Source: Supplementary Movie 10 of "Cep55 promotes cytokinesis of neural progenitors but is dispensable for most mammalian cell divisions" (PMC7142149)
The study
At the end of division, daughter cells are joined by a thin intercellular bridge with the midbody at its centre. In cell lines, Cep55 is held to bring the ESCRT-III complex to the midbody to cut the bridge (abscission). The authors compare mouse cells with and without Cep55.

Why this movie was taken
ESCRT-III proteins can be present only briefly, so fixed cells might miss them; living cells were filmed. These are immortalized tail tip fibroblasts from Cep55+/+ (normal) mice, cultured on poly-l-lysine to test another growth surface. Green: Chmp4B-EGFP, an ESCRT-III subunit. Magenta: SiR-tubulin, labelling microtubules, including those of the bridge. One merged panel, 40x objective; stacks of 9 planes 1 µm apart every 3 min (how they were combined for display is not stated). The clock runs from 0 to 177 min; some file frames are repeats. Scale bar 10 µm. An added arrow is an annotation.

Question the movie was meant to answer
Where is Chmp4B-EGFP over time, relative to the bridge microtubules, as this cell completes division on poly-l-lysine?

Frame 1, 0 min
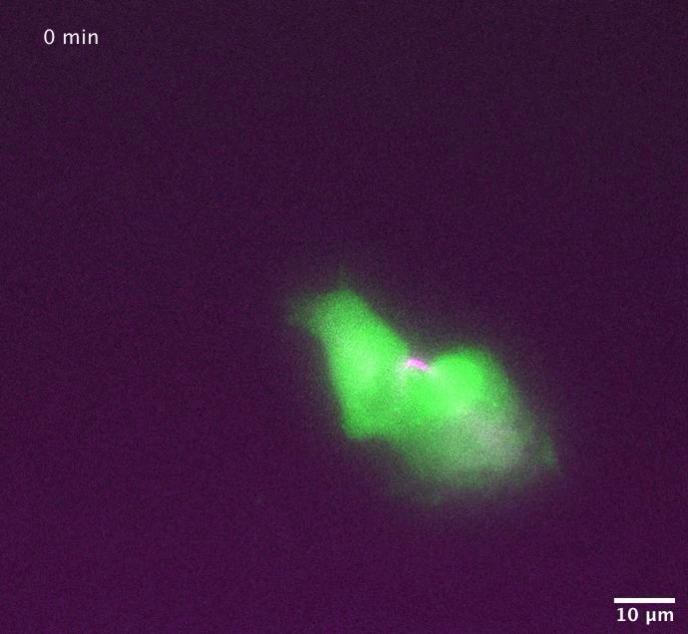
Two daughter fibroblasts appear to be completing furrowing: their midzone microtubules are already packed into a short, bridge-like bundle, and Chmp4B has not visibly gathered there. SiR-tubulin picks out this compact bundle, about 4 µm long, in the cleft between them, far brighter than the microtubules elsewhere. The midbody itself is not resolved. Chmp4B-filled cell material still spans a broad contact beside the bundle, so the furrow may not have closed fully, or the daughters may simply overlap there. Both daughters have broad, angular outlines, so they are probably respreading on the poly-l-lysine.

Chmp4B-EGFP fills both cell bodies diffusely, as expected for a largely soluble pool of ESCRT-III subunits. I see no separate focus on the bundle, although bright cytoplasm beside and beneath it could hide a weak one.

In cell lines, Cep55 at the midbody recruits ALIX and TSG101/ESCRT-I, which promote Chmp4B assembly. ESCRT-III filaments then form beside the midbody and constrict the membrane, while spastin, recruited by ESCRT-III, severs the microtubules. VPS4 remodels and disassembles the polymer, so its stay can be brief.

These cells have Cep55, so the movie provides the normal reference: whether and when Chmp4B concentrates on the bridge, on which side of the midbody, and how that timing relates to loss of the bridge microtubules.

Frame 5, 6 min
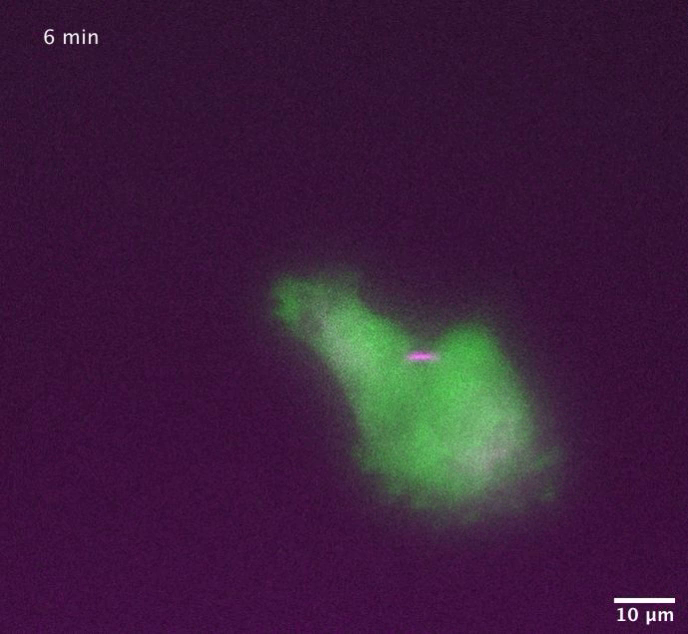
The daughters are flattening and spreading, and this is probably pulling the bridge straight; Chmp4B still shows no gathering there. The bundle, short and bowed at 0 min, has swung round into a thin, straight rod about 5 µm long with tapered ends. Antiparallel microtubules packed at the midzone would give that shape, and traction from the two daughters could align it. Continued compaction by the furrow could also contribute.

The elongated daughter has pushed a broad, ruffled edge away from the bridge, while the other has widened, consistent with post-mitotic re-adhesion to the poly-l-lysine. Diffuse Chmp4B looks dimmer throughout both cells, most simply because the same soluble pool now lies in thinner cytoplasm; bleaching or focus could add to this. That loss of haze makes the absence of a focus on the bundle somewhat more convincing, though a weak one could still be missed. The intact bundle gives no sign that its microtubules are being cut.

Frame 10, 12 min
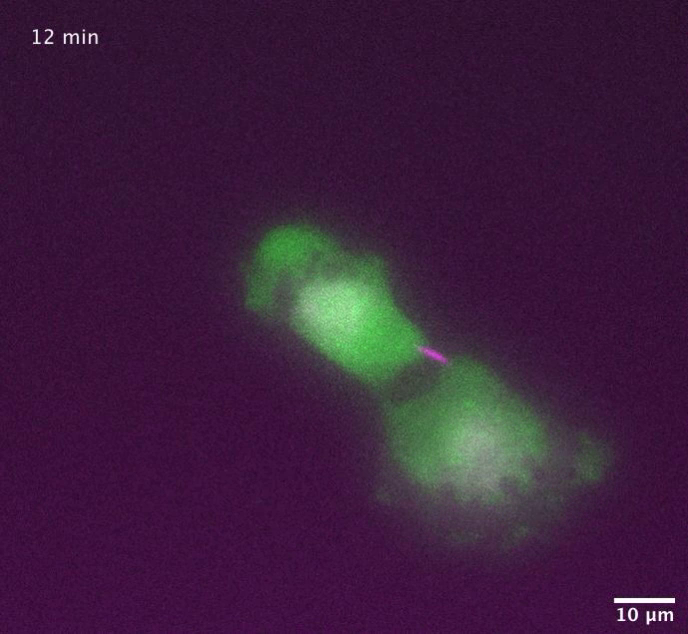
The daughters are crawling apart, and a gap opens between the bridge and a second, fainter band of cell material beside it; the bridge still carries no Chmp4B focus. From 6 to 9 min the pair mainly elongates, with ruffled protrusions at the ends facing away from the bridge. By 12 min their broad contact has thinned to a weakly Chmp4B-filled cleft, slightly brighter along its edge away from the bridge, probably thin lamella still joining or overlapping the two cells. The bundle has turned to lie along the axis between the cells, as expected if opposing traction now acts through the bridge.

Its length stays near 5 µm, so the cells separate without visibly stretching the packed midzone microtubules, and no gap suggests severing. Chmp4B haze brightens in the daughter that has become more compact and stays weaker in the flatter one, supporting cytoplasmic thickness as a cause of the earlier dimming. With the bridge mostly clear of cytoplasm, its lack of Chmp4B is more convincing: probably the bridge has not yet begun detectable ESCRT-III assembly.

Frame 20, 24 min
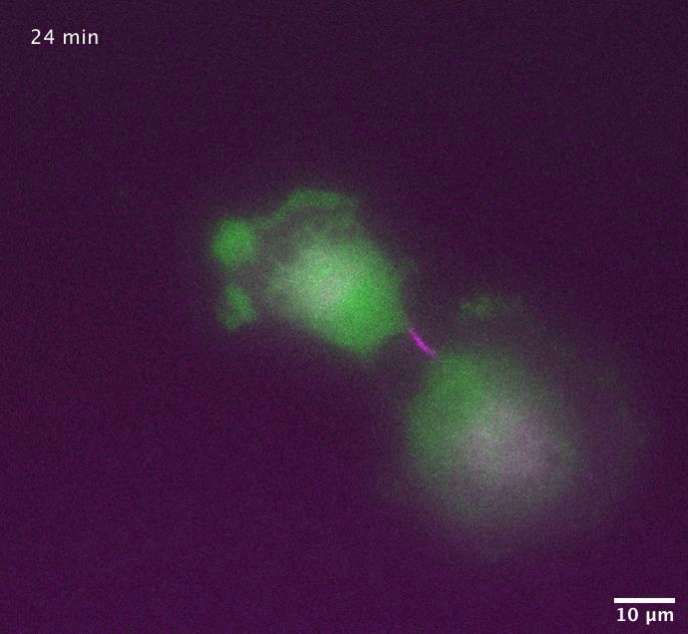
The daughters release a second contact beside the bridge, leaving the bridge as their only clear link, and Chmp4B has still not gathered on it. The strap of cell material is distinct at 15 and 18 min, faint at 21 and gone by 24. It was probably overlapping or adherent lamellae pulled apart as the cells retracted, since the furrow should leave only one cytoplasmic connection.

The microtubule bundle grows slightly longer, to about 6 µm, and thinner, and stays unbroken. Its slight bow at 24 min argues against strong tension.

One daughter spreads a fan-shaped lamella away from the bridge, then by 24 min carries rounded lobes at that edge. These are probably ruffles or blebs filled with soluble Chmp4B; they are micrometres wide and far from the bridge, so they are unlikely to be abscission-related ESCRT-III. The other daughter blurs, probably thickening or leaving focus.

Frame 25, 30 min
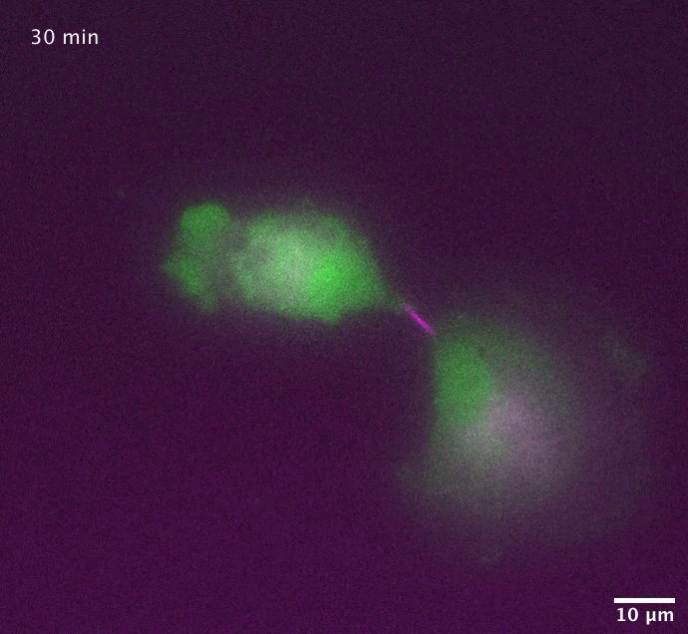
The daughters now pull on the bridge more clearly, and its microtubules hold, still without a Chmp4B focus. The bundle loses its bow by 27 min. By 30 min the more distant-moving daughter has narrowed and tapers to a cone at one end of the bundle, while its partner is drawn to a corner at the other. That geometry suggests rising tension, revising the slackness at 24 min. The bundle stays continuous and about 6–7 µm long, so the cell margins deform more than the packed microtubules do.

Faint Chmp4B at the cone's tip is continuous with the cell body, so it is probably soluble protein in the neck, not ESCRT-III assembly. The rounded lobes at the far end merge at 27 min into a broader protrusion, favouring dynamic ruffles or blebs.

In each daughter, a smooth Chmp4B-rich, tubulin-poor region faces the bridge. These may be nuclei containing some of the fusion protein, though thicker cytoplasm could also explain them.

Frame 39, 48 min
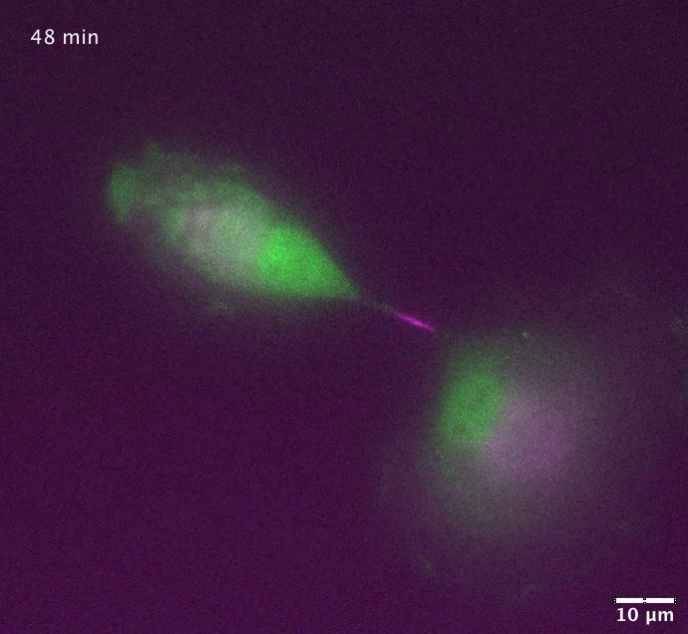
The daughters keep crawling apart, and the bridge lengthens mainly by drawing out a thin neck beside the microtubule bundle, still without a clear Chmp4B focus on it. From 39 min the elongated daughter trails a narrow tether, reaching about 6 µm by 48 min, while the bundle stays unbroken at about 7 µm. The packed midzone probably resists stretching while the more pliable neck yields. Faint Chmp4B along the neck is weaker than in the cell body, so soluble protein fits best, though weak recruitment cannot be excluded.

A small Chmp4B spot in the partner, distinct from 36 min, drifts from about 6 to 15 µm away from the bridge; it is probably an endosome or aggregate, not abscission machinery.

The Chmp4B-rich regions now have sharper boundaries and the partner's is oval and mottled, strengthening the nuclear interpretation. Each probable nucleus lies toward the bridge, with microtubule-rich cytoplasm beyond it, consistent with fibroblasts polarised to migrate apart.

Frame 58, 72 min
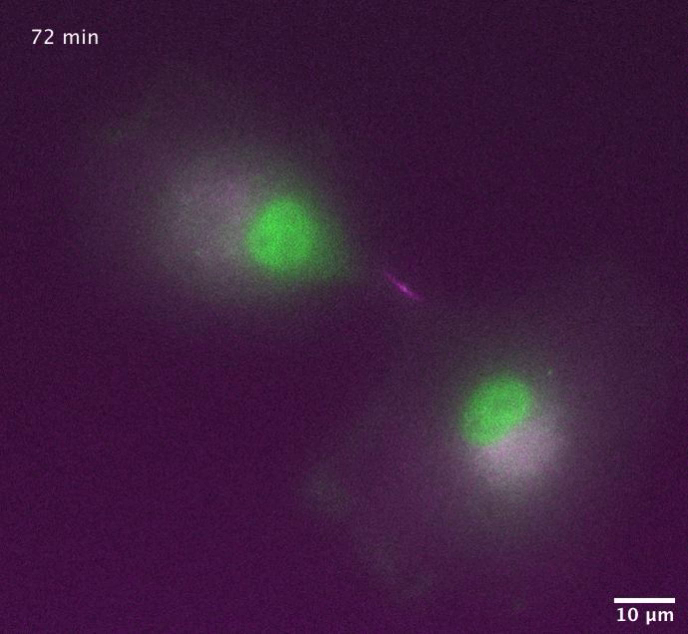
Both daughters flatten onto the substrate while their bridge stays unsevered, and Chmp4B begins to show weakly at its middle. A faint, narrow Chmp4B spot emerges on the brightest part of the microtubule bundle at about 51–54 min. By 60–66 min it is nearly twice its 36–48 min level; it dims at 69 min and is back at 72. It is sharper than the signal along the bundle's arms, and the Cep55-/- bridge in the authors' Movie 9 shows no such spot, so early, low-level recruitment near the midbody is likely. Focus could explain the dip.

The elongated daughter changes most between 54 and 66 min: its ruffled outer edge gives way to a broad, faint lamella. Its partner also extends thin lamella by 72 min. The Chmp4B-rich ovals now stand out sharply beside tubulin-rich cytoplasm, further supporting their identity as nuclei; they reach about 48 µm apart by 63 min and then stop separating.

Soluble Chmp4B fades from the neck after 51 min, probably because the neck has thinned; its membrane is unlabelled, so the loss does not show abscission. The microtubule bundle dims and looks finer but remains continuous, about 7–8 µm long and brightest near its middle. Gradual microtubule loss, bleaching or defocus could each contribute.

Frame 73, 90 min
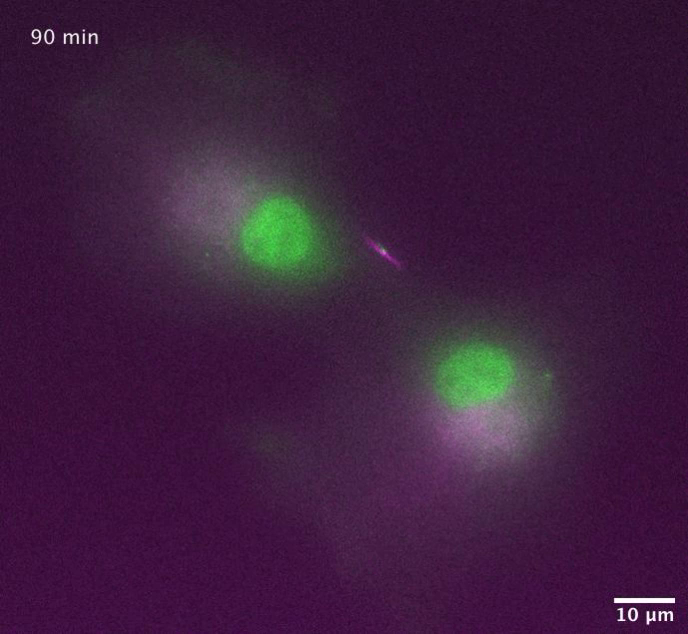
Chmp4B now concentrates clearly on the bridge, so ESCRT-III recruitment has gone from weak to strong. The faint mid-bridge signal, low again at 75 min, recovers at 78 min. It becomes an unmistakable focus at 81 min, about 1.5 times as bright, where the authors' arrow points; by 90 min it is a compact spot about twice its 78 min level. It stays near the middle of the microtubule bundle as the bundle moves, so it is unlikely to be a passing cytoplasmic particle. That is where the midbody should lie, consistent with recruitment through Cep55, although Cep55 is not labelled. One ring or two flanking ones could not be told apart in a spot this small.

Microtubules remain continuous on both sides of the spot, so Chmp4B arrives before any visible severing. The bundle, still about 8 µm long, looks brighter again, making defocus the likelier cause of its earlier dimming.

The partner's nucleus moves toward the bridge and the internuclear distance falls from about 47 to 41 µm. The largest step, about 3 µm, comes between 81 and 84 min, once the focus is already clear. Easing tension might therefore help ESCRT-III accumulate, but it does not precede its arrival.

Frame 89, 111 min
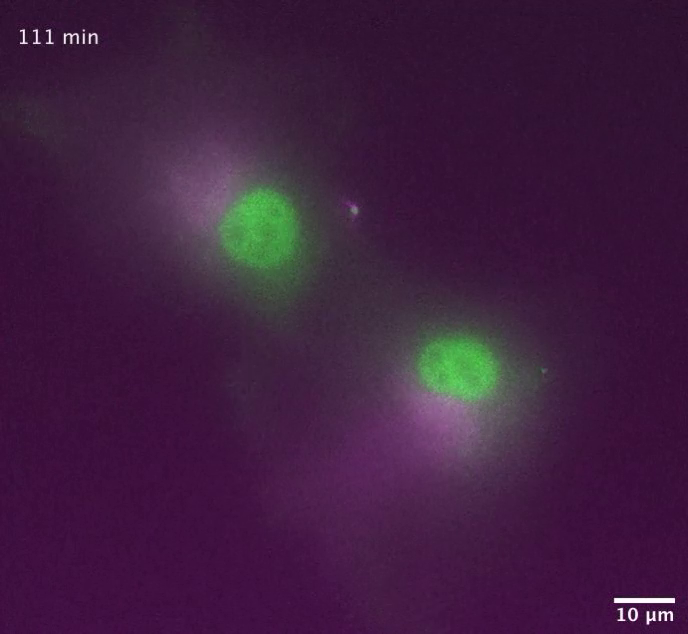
The bridge is probably being cut on one side of the Chmp4B focus, the side toward the partner, whose nucleus lies farther away. Through 96 min the microtubule bundle remains continuous across the focus, but the partner-side arm already carries about half its earlier tubulin, and by 102 min about a fifth. The opposite arm holds until 99 min, drops to less than half by 105 and then persists. By 105–108 min the bundle is short and kinked, and by 111 min only a stub remains beside a compact Chmp4B spot.

Microtubule loss therefore follows the clear Chmp4B focus by about 15–21 min, as expected if ESCRT-III constricts the bridge and spastin severs its microtubules, though neither step is resolved here. The remnant shifts about 8 µm. Part of that is drift of both cells; relative to the nuclei it moves about 5 µm toward the daughter that keeps its arm, as a bridge released on the other side should recoil. Tilting out of focus could shorten the bundle too. In HeLa cells the microtubule and membrane cuts are separate events (PMC10908825), and here the membrane is unlabelled, so complete abscission is not proven. Chmp4B persists on the remnant, so it has not fully disassembled there, and a second cut is not yet evident.

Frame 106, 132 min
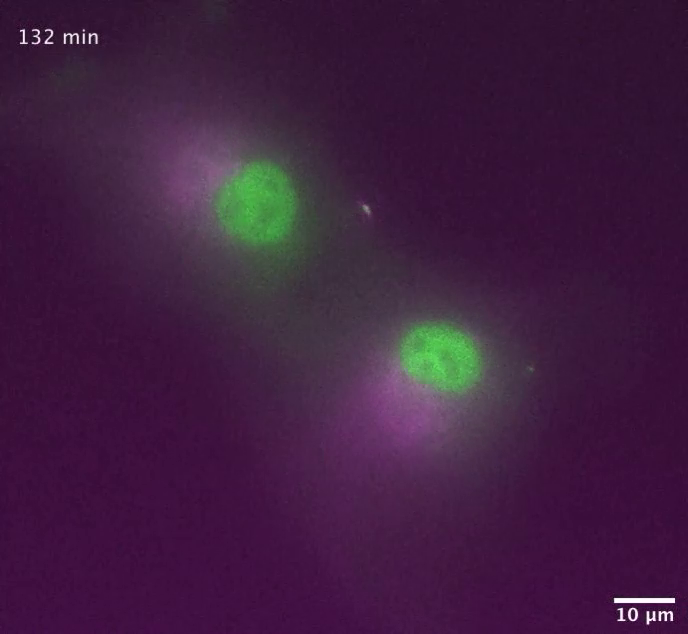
Chmp4B stays concentrated on the midbody remnant while its last microtubules are probably lost, consistent with the bridge being dismantled on its second side. Through 123 min the tubulin arm facing the nearer nucleus persists. Between 123 and 126 min that arm falls to about a third and stays low, leaving a remnant about 3 µm long, with a faint tubulin tail on the opposite side. That tail, also visible at 123 min, means the first arm was not lost right up to the focus, or that tilt hid part of it at 111 min. Second-side severing is therefore likely but not certain, since tilt or slow depolymerisation could look similar.

At 126 min Chmp4B appears as two spots about 1 µm apart along the remnant. Assemblies on both sides of the midbody would look like this, although tubulin is doubled in the same frame, so movement between focal planes could also split one spot.

Chmp4B has now lasted about 50 min since its first clear focus, outlasting most of the bridge microtubules; VPS4 has evidently not cleared it, and it may be retained in the remnant. The remnant ends only about 2 µm from where it began and stays between the daughters, so it is probably still tethered or stuck to a cell surface. The nuclei remain about 40 µm apart.

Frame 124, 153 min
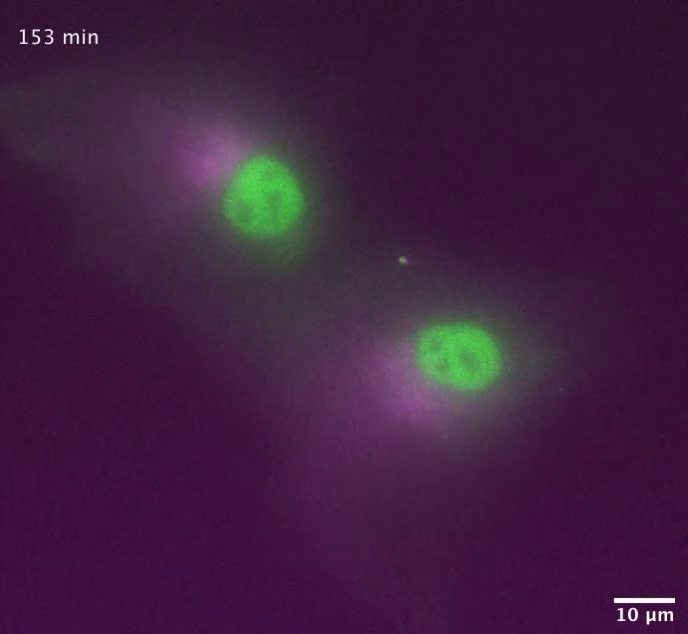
The midbody remnant is now being carried from one daughter's side toward the other, still bearing Chmp4B. It moves about 10 µm in all, most of it by 141 min, while the nuclei stay about 40 µm apart. At 132 min it lay nearer the daughter whose tubulin arm was lost last; now it lies nearer the partner. Such travel strengthens the case that the second side has let go.

The remnant may be reeled in by a surviving membrane tether, which would mean the first side was never fully cut, or carried on a cell surface, for example by actin flow. The unlabelled membrane leaves both open.

Chmp4B dims at 135 min, is bright from 138 to 147 min and is weaker by 153 min. The remnant reorients meanwhile, so tilt or focus may explain this better than reassembly or removal by VPS4. A short tubulin stub stays beside Chmp4B, about 70 min after its first clear focus, with no long microtubule arm regrown.

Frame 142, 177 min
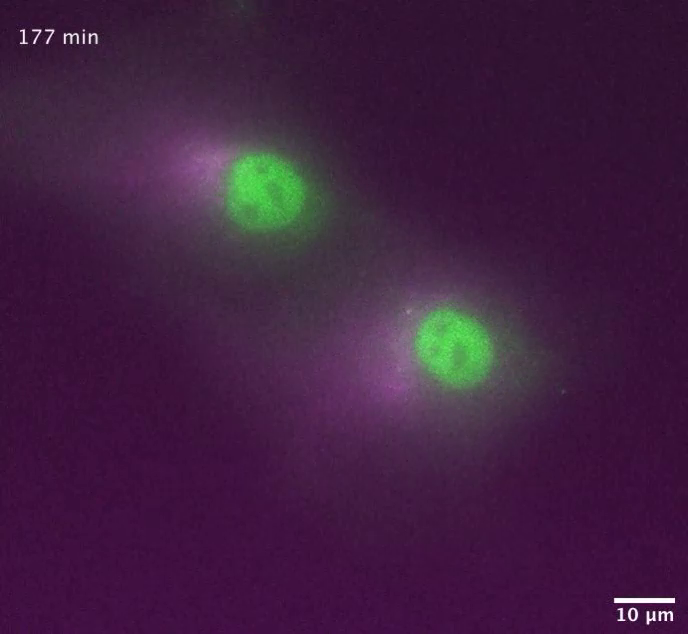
The partner daughter now appears to be collecting the midbody remnant, which ends the movie beside its nucleus. The remnant moves about 8 µm from 153 min, including a jump of roughly 5–6 µm between 165 and 168 min, then stalls about 3 µm from the nuclear edge. Because the nuclei stay about 40 µm apart, the remnant is moving relative to the cells. Actin flow on the cell surface, recoil of a remaining tether, or uptake and inward transport could each carry it; the unlabelled membrane leaves these open.

Chmp4B on the remnant fades to a faint point by 165 min, partly recovers at 171 min and is weak at 177 min, with only a trace of tubulin. Disassembly is possible, but focus could explain the fluctuation. No microtubule link reappears, which supports release from the other daughter. This Cep55-positive cell therefore gathers Chmp4B mid-bridge before its microtubules are lost, consistent with abscission, although membrane cutting is not shown.

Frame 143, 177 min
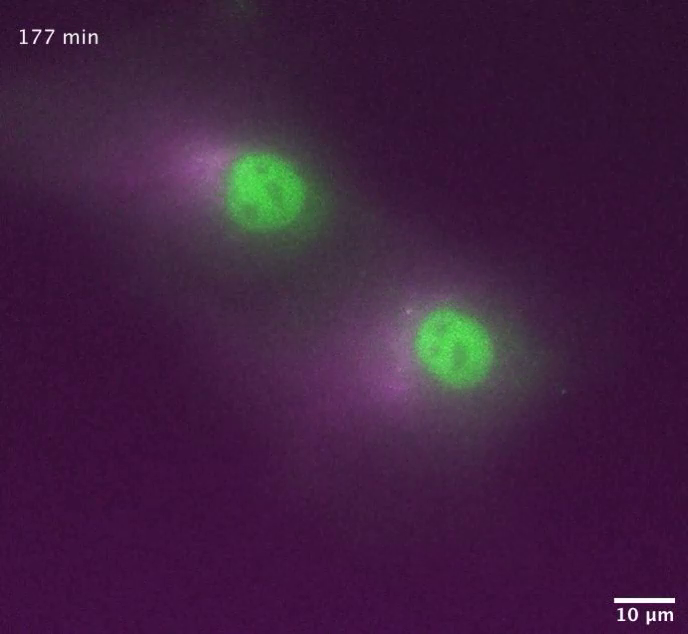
The system has not advanced: both frames carry the 177 min clock and show the same moment, so their slight difference in contrast says nothing about Chmp4B turnover or remnant movement. The end state is two daughters with nuclei about 40 µm apart, no visible microtubule bundle between them, and a faint Chmp4B-bearing point about 3 µm from the partner's nucleus.

That point is probably the midbody remnant. A similar speck on the nucleus's far side is a separate, older particle, present at every time point since 36 min and seen together with the remnant before and after the 165–168 min jump. It therefore does not weaken the remnant's identity; the 3 min gap in sampling at the jump is the remaining doubt. Collection by the partner is likely, on its surface or inside it.

Darker patches resembling nucleoli in the Chmp4B-rich ovals further support their being nuclei. The partner's tubulin-rich cytoplasm, which lay on the side of its nucleus away from its sister at 48 min, has swung round to lie partly toward her, so the outward polarity inferred then no longer holds for that daughter. The elongated daughter's still lies on its far side.

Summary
Two daughter fibroblasts respread, crawl apart and probably complete abscission after Chmp4B gathers on their bridge. Through 24 min they shed a second contact, leaving the bridge as their only clear link. Its packed microtubules stay continuous while the cells pull; a thin neck beside them stretches by 48 min. Chmp4B is mostly soluble and increasingly prominent in probable nuclei by 72 min, but a weak mid-bridge spot emerges from about 51–54 min.

That spot becomes a clear focus at 81 min and a compact one by 90, while the daughters move closer. In cell lines, Cep55 recruits ALIX and ESCRT-I, which promote Chmp4B assembly; ESCRT-III narrows the membrane while spastin severs microtubules. Consistent with that sequence, the partner-side microtubule arm is mostly lost between 96 and 102 min, the remnant recoils toward the other daughter, and the second arm is mostly lost by about 126 min. The Chmp4B-bearing remnant then travels toward the partner and probably ends beside its nucleus at 177 min. Membrane, Cep55, VPS4 and spastin are unlabelled, so cutting and its agents are inferred.

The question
Partly answered. Chmp4B-EGFP is weakly detectable near the middle of the microtubule bundle from about 51–54 min, distinct at 60–66, and clear at 81–90 min. The clear focus precedes the first arm's loss by about 15–21 min, the weak signal by about 45, and Chmp4B stays on the remnant as the second arm disappears. It remains strong through 147 min, peaking near 144, then fades unevenly. Location and order are therefore fairly clear. Two spots about 1 µm apart at 126 min hint at assemblies on both sides of the midbody, but movement could split one spot. The exact cut site and membrane separation are unresolved; focus and tilt weaken exact timing. This single cell supports recruitment on poly-l-lysine. The authors' Cep55-/- bridge (Movie 9) shows no comparable spot, which fits Cep55 dependence, but one cell each cannot prove it or a substrate effect.

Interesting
Chmp4B-EGFP appears enriched in both nuclei, with darker, nucleolus-like patches by 132 min. Nuclei in the Cep55-/- movie look the same, so this does not need Cep55. CHMP4B co-precipitates with chromatin proteins (PMC3967805), but a tag or overexpression artefact is possible. Test with a DNA dye, EGFP alone, endogenous Chmp4B staining and export inhibition.

The daughters approach from about 47 to 41 µm between nuclei. In HeLa cells, lower bridge tension promotes abscission (PMC9730121), but here the largest step comes at 81–84 min, after the focus is clear, so easing could at most reinforce assembly. Test by micromanipulating tension, or confining pairs on micropatterns, while timing Chmp4B arrival.

The partner's tubulin-rich cytoplasm swings round its nucleus between 72 and 177 min, from facing away from its sister to partly facing her. It may mark the centrosome; in zebrafish embryos and human cells the older centrosome moves toward the bridge before abscission (PMC8933627). Here much of the swing follows the first arm's loss, so the link is a guess. Test with a centriole marker.

The remnant keeps Chmp4B after microtubule loss and apparently goes to one daughter; the speck on the nucleus's far side is a separate particle present since 36 min. Chmp4B also stays on a remnant beside one daughter in the authors' Movie 8. Inheritance is likely; surface retention versus uptake is open. Test with membrane and midbody markers, surface-accessibility labelling and VPS4 inhibition.

